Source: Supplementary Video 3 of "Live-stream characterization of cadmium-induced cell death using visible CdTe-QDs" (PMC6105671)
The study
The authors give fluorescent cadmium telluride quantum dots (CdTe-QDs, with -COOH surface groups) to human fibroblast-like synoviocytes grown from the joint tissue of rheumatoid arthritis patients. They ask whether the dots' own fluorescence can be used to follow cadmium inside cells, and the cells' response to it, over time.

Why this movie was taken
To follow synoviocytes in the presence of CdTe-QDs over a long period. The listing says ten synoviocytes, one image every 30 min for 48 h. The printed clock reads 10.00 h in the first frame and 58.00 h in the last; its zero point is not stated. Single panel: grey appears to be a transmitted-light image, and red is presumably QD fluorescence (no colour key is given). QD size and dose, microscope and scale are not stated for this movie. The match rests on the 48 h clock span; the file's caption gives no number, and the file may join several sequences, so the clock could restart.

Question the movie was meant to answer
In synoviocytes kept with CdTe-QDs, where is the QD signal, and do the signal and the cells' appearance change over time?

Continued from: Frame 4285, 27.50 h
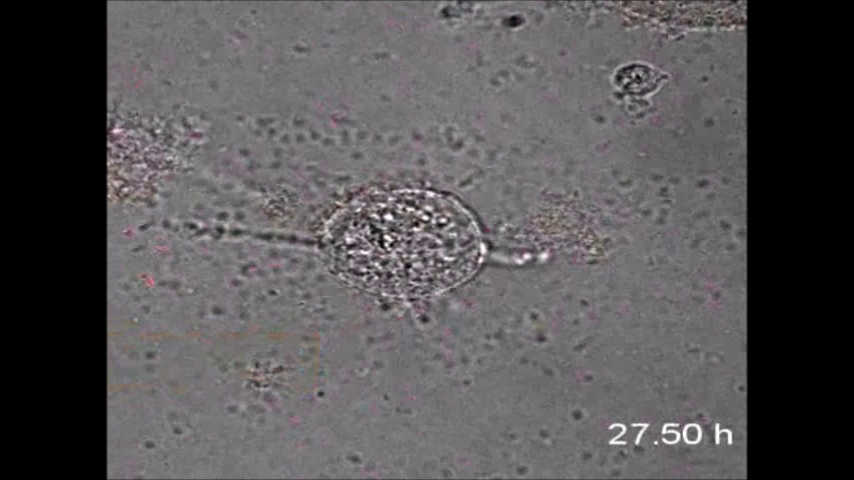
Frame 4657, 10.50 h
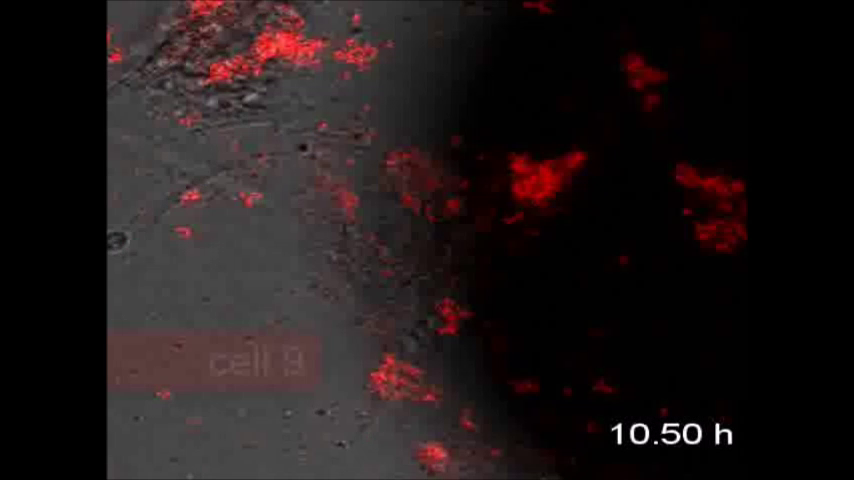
The eighth synoviocyte stays dead through 53 h: its round sac, coarse inclusions, beaded process and refractile stub all hold position, as expected without ATP-driven transport or contraction. The sac neither bursts nor deflates visibly, so water and ions have probably equilibrated while cross-linked protein holds its shape. The aggregate beside the stub loses its last faint QD tint between 28 and 29 h, but the whole field darkens in that step, so this is mostly an imaging change. Its granular material is still there at 53 h, and a larger mass farther away keeps only a trace of signal. Visible material thus outlasts emission outside the cell, although the granules' cadmium content is unknown.

The movie then restarts with a ninth synoviocyte at 10.5 h. A thin, granular cell with sparse, dispersed dots seems to lie at the edge of a shadow, which hides its outline, so its health cannot be judged. A neighbour is thick and granular but still has long processes, with dense QD patches over or on its body. Bright clusters persist inside the shadow, so it blocks mainly transmitted light; whether they sit on cells is unknown.

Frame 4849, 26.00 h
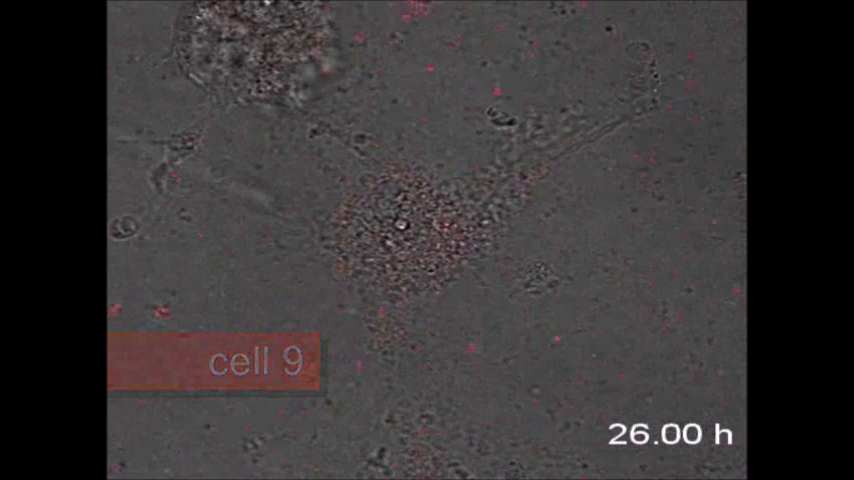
The ninth synoviocyte probably dies while still spread, like the fifth. With the shadow gone at 11 h, it proves more heavily labelled than it seemed, with bright clusters at the base of its long, taut process. By 13 h QD patches line its upper margin and dots speckle its granular cytoplasm, fitting endosomes and lysosomes, though surface attachment remains possible. The patches fade from 13 to 14.5 h while the process stays taut. Between 14.5 and 15.5 h the process fails, becoming faint and then a shortened, beaded remnant, and a refractile inclusion appears in the body. The body, this inclusion and dim puncta then barely change through 26 h, suggesting that transport and contraction have failed while old adhesions hold the shape.

The neighbour dims on a similar schedule and loses its process by 15.5 h, but rounds up more slowly, becoming a compact granular mass by 24 h. Similar fading therefore accompanies different final shapes, perhaps reflecting adhesion strength. Released Cd²⁺ could contribute to both deaths but is not seen. Granular material over the ninth cell's upper flank shifts after dimming, so it was probably loosely attached aggregate.

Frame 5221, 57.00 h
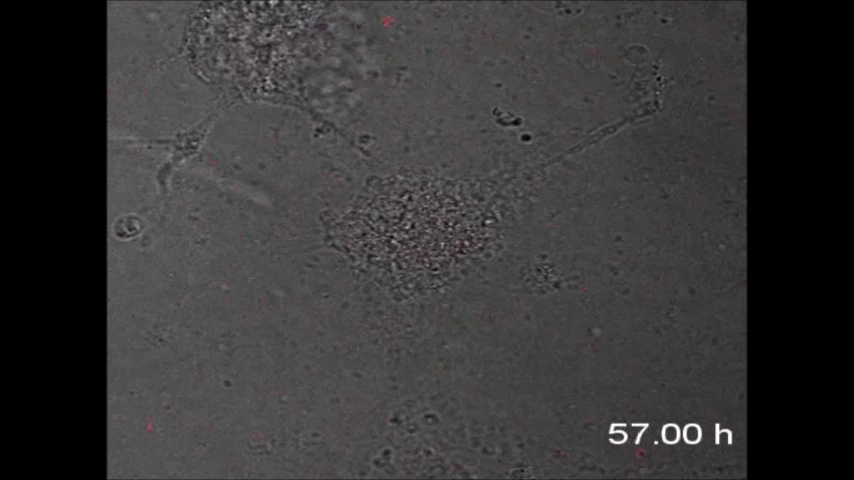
The ninth synoviocyte stays dead but slowly decays, losing its thin parts while its thick body holds. It neither re-spreads nor retracts through 57 h. The granules of its tapered lower cytoplasm fade over many hours, are faint by about 45 h and almost gone by 57 h; leaked lysosomal proteases may be loosening thin cytoplasm, though focus drift could contribute. Granular material along the upper flank clears by 36.5 h, supporting loosely attached aggregate, and the thin process strand persists to 57 h, probably held by old adhesions.

The body and tapered cytoplasm lose most of their QD tint in one step between 28 and 29 h. The background darkens in the same step, as it did in earlier fields at the same clock time, so this is mostly an imaging change rather than dot erosion. After it, faint puncta toward one side of the body barely change to 57 h, as expected in an inert cell. The rounded neighbour persists, with loosened-looking material on one side. Neither cell fragments in an apoptotic-like way, and off-cell specks still shift, consistent with drift.

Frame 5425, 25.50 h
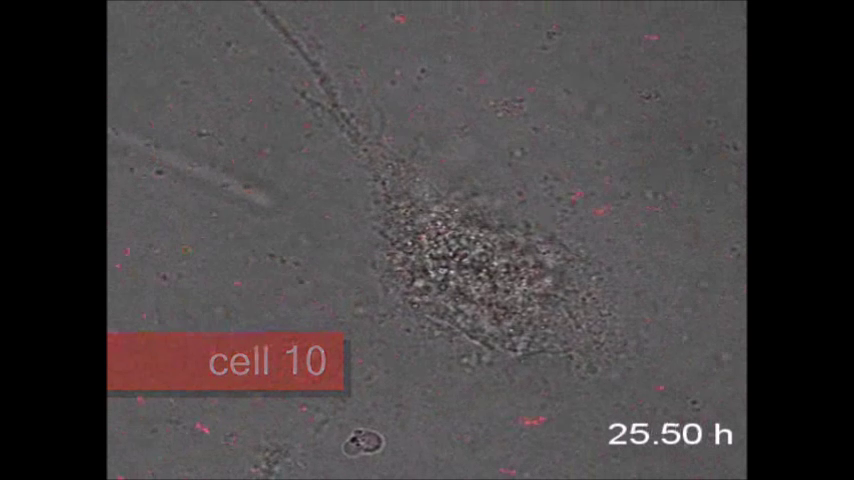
The tenth synoviocyte probably dies between 12 and 13 h, staying spread like the fifth and ninth, and its fluorescence falls first. At 11 h it has a smooth, taut process and a dense band of dots over its thick, granular body; uptake and surface attachment cannot be separated. By 12 h about two-thirds of that signal is gone while the process is still taut and fine strands remain on the opposite side. By 13 h the signal is near background, the process is faint and uneven, as if its cytoskeleton is failing, and most of the fine strands have disappeared. The granular body then holds its outline through 25.5 h, consistent with energy failure while old adhesions resist retraction.

An off-cell aggregate near the process is still bright at 14.5 h, fades by about 20.5 h, and leaves its granules in place. Uniform bleaching alone therefore poorly explains the cell's faster loss. Acidic lysosomes or oxidation could speed erosion there, releasing Cd²⁺, but overlying aggregate may also have detached. Dimming before visible failure fits that route without proving it.

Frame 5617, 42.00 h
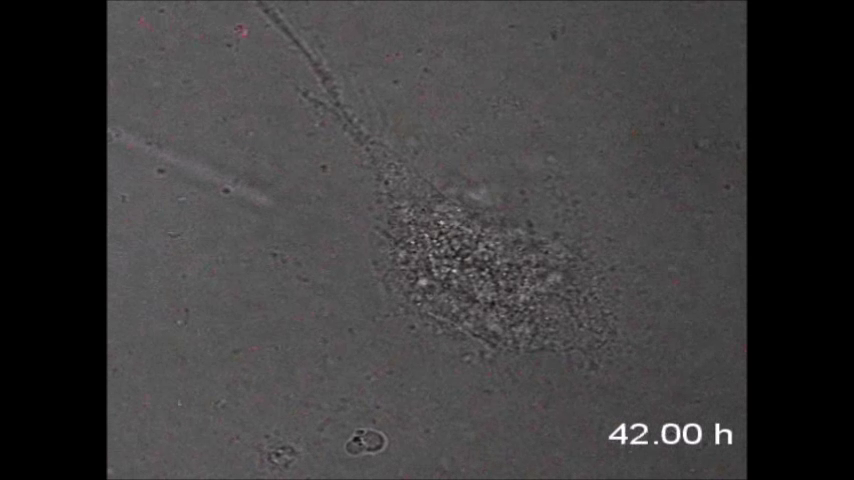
The tenth synoviocyte stays dead and spread, with little further change of its own. From 25.5 to 42 h its granular body and long process keep their outline, with no re-spreading, late retraction or apoptotic-like fragmentation. Old adhesions and cross-linked proteins probably hold this shell in place without ATP. Its granules keep their contrast relative to the background, so no breakdown of vesicles is visible.

The faint QD tint over the body disappears between 28 and 29 h, when the empty background loses brightness and tint too. Earlier fields dimmed at the same clock time, so this is an imaging change and says nothing about dots eroding in the carcass. Whether the granules still hold cadmium is unknown.

The off-cell aggregate near the process keeps its granules for a time; they thin from about 36 h and are barely visible at 42 h, so late dissolution or dispersal follows its dimming. Bright specks elsewhere change place between views and become scarcer overall, consistent with drift plus continuing loss of emission.

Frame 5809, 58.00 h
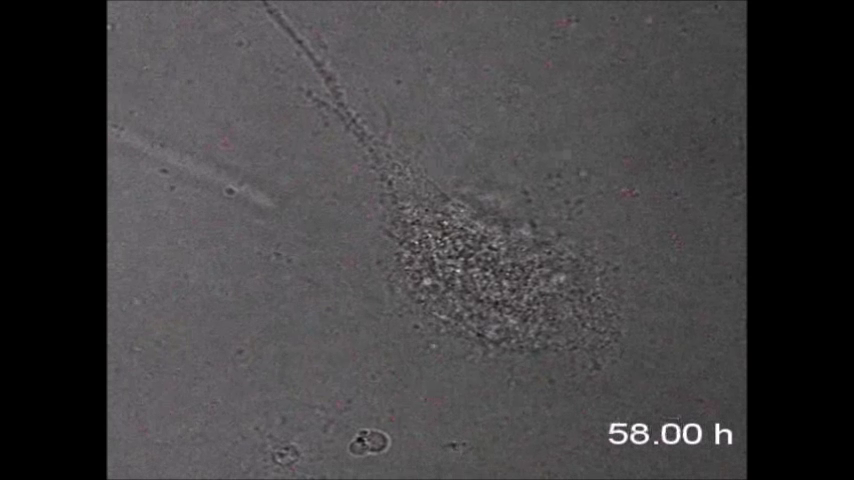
The tenth synoviocyte remains an inert shell to the end. From 42 to 58 h its granular body and anchored process hold their shape, without re-spreading, retraction or fragmentation. Its lower margin softens slightly, perhaps as the remaining membrane or cortex loosens, though focus drift could do the same. The body regains no lasting QD signal. The faint specks around it change between views and some may be detector noise, so they show neither uptake nor release.

Across the ten cells, most signal is lost early, within hours of collapse, swelling or arrest while spread, and none of the cells recovers. Differences in adhesion, contractility and membrane leakage could produce these different final shapes. The movie fits a model in which eroding dots release Cd²⁺ that damages lysosomes and mitochondria. It cannot prove that model: off-cell aggregates also dim, free Cd²⁺ is not seen, and no dot-free cells are shown to exclude light or culture stress. Lost fluorescence therefore cannot be read as lost cadmium.

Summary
Fibroblast-like synoviocytes can take up CdTe-QDs into endosomes and lysosomes. There, acid and oxidation could erode the dots, ending emission and releasing Cd²⁺ that binds thiols and damages mitochondria; this movie does not show those steps. It follows ten synoviocytes in turn, each from about 10 to 58 h on a restarting clock. Most are first seen spread or elongated, with processes and bright dots over or beside them. Between about 13 and 20.5 h every cell visibly fails, and most of its signal is lost by then or within a few hours. Cells 1, 2, 6 and 7 contract, with bulges on 6 (16.5 h). Cells 3 (18-19 h), 4 (20.5-22 h) and 8 (15 h) become rounded sacs; 3 and 4 contract first and deflate afterwards. Cells 5, 9 and 10 stop while still spread. None re-spreads, divides or visibly fragments, so a necrosis-like death is likely, though no death stain is shown and CdTe dots cause mainly apoptosis in L929 fibroblasts [PMC3618428]. The remains then persist for 30 h or more, with slow loss of processes and thin cytoplasm.

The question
The movie answers partly. Early signal lies over granule-rich cell bodies (cell 1, 10.00 h), in patches at cell margins (cell 6, 11.50 h) and in off-cell aggregates, so uptake and surface attachment cannot be separated. Both signal and appearance clearly change: most fluorescence fades by 13-23 h, while cells retract, swell or become inert. By 28.50 h cell 3 is an almost unlabelled sac, and by 58.00 h cell 10 is a granular shell. All ten fields also lose signal and background brightness together between about 28 and 29 h; that step is an imaging change and should not be read as biology. The early link is clear, but its cause is not: order varies between cells, free Cd²⁺ is unseen, and bleaching, drift and culture stress lack controls. Lost signal does not mean lost cadmium.

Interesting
1. Cells fail within similar hours but end as contracted bodies, sacs or spread shells. Adhesion strength, contractility or the speed of ATP loss may set the shape. The variety is clear; the explanation is a guess. Imaging actin, vinculin, ATP and membrane permeability, with and without a ROCK inhibitor, would test it.

2. Off-cell aggregates dim while their granules remain for a time (cell 8, 17.5 h; cell 10, about 20.5 h). Dots may therefore erode, quench or bleach without lysosomes. I am fairly confident of the dimming, not its mechanism. Cell-free dots in the same medium, lit or dark, plus elemental cadmium mapping, would separate these.

3. Signal falls before the cell changes shape in cells 2, 7, 8 and 10. In cell 1 it holds steady to 13.5 h and vanishes with the collapse; cells 3 (17-18 h) and 5 (15-16 h) show a sudden extra drop as they swell or stop; cell 4 rounds up while patches are bright. Cd²⁺ from slowly eroded dots may kill some cells, while in others dots may be lost because vesicles or membranes rupture. The timing is clear to within an hour or two; the routes are a guess. A Cd²⁺ sensor, lysosomal and viability dyes at every 30 min image, and Cd²⁺ salt and dot-free controls would order the events.

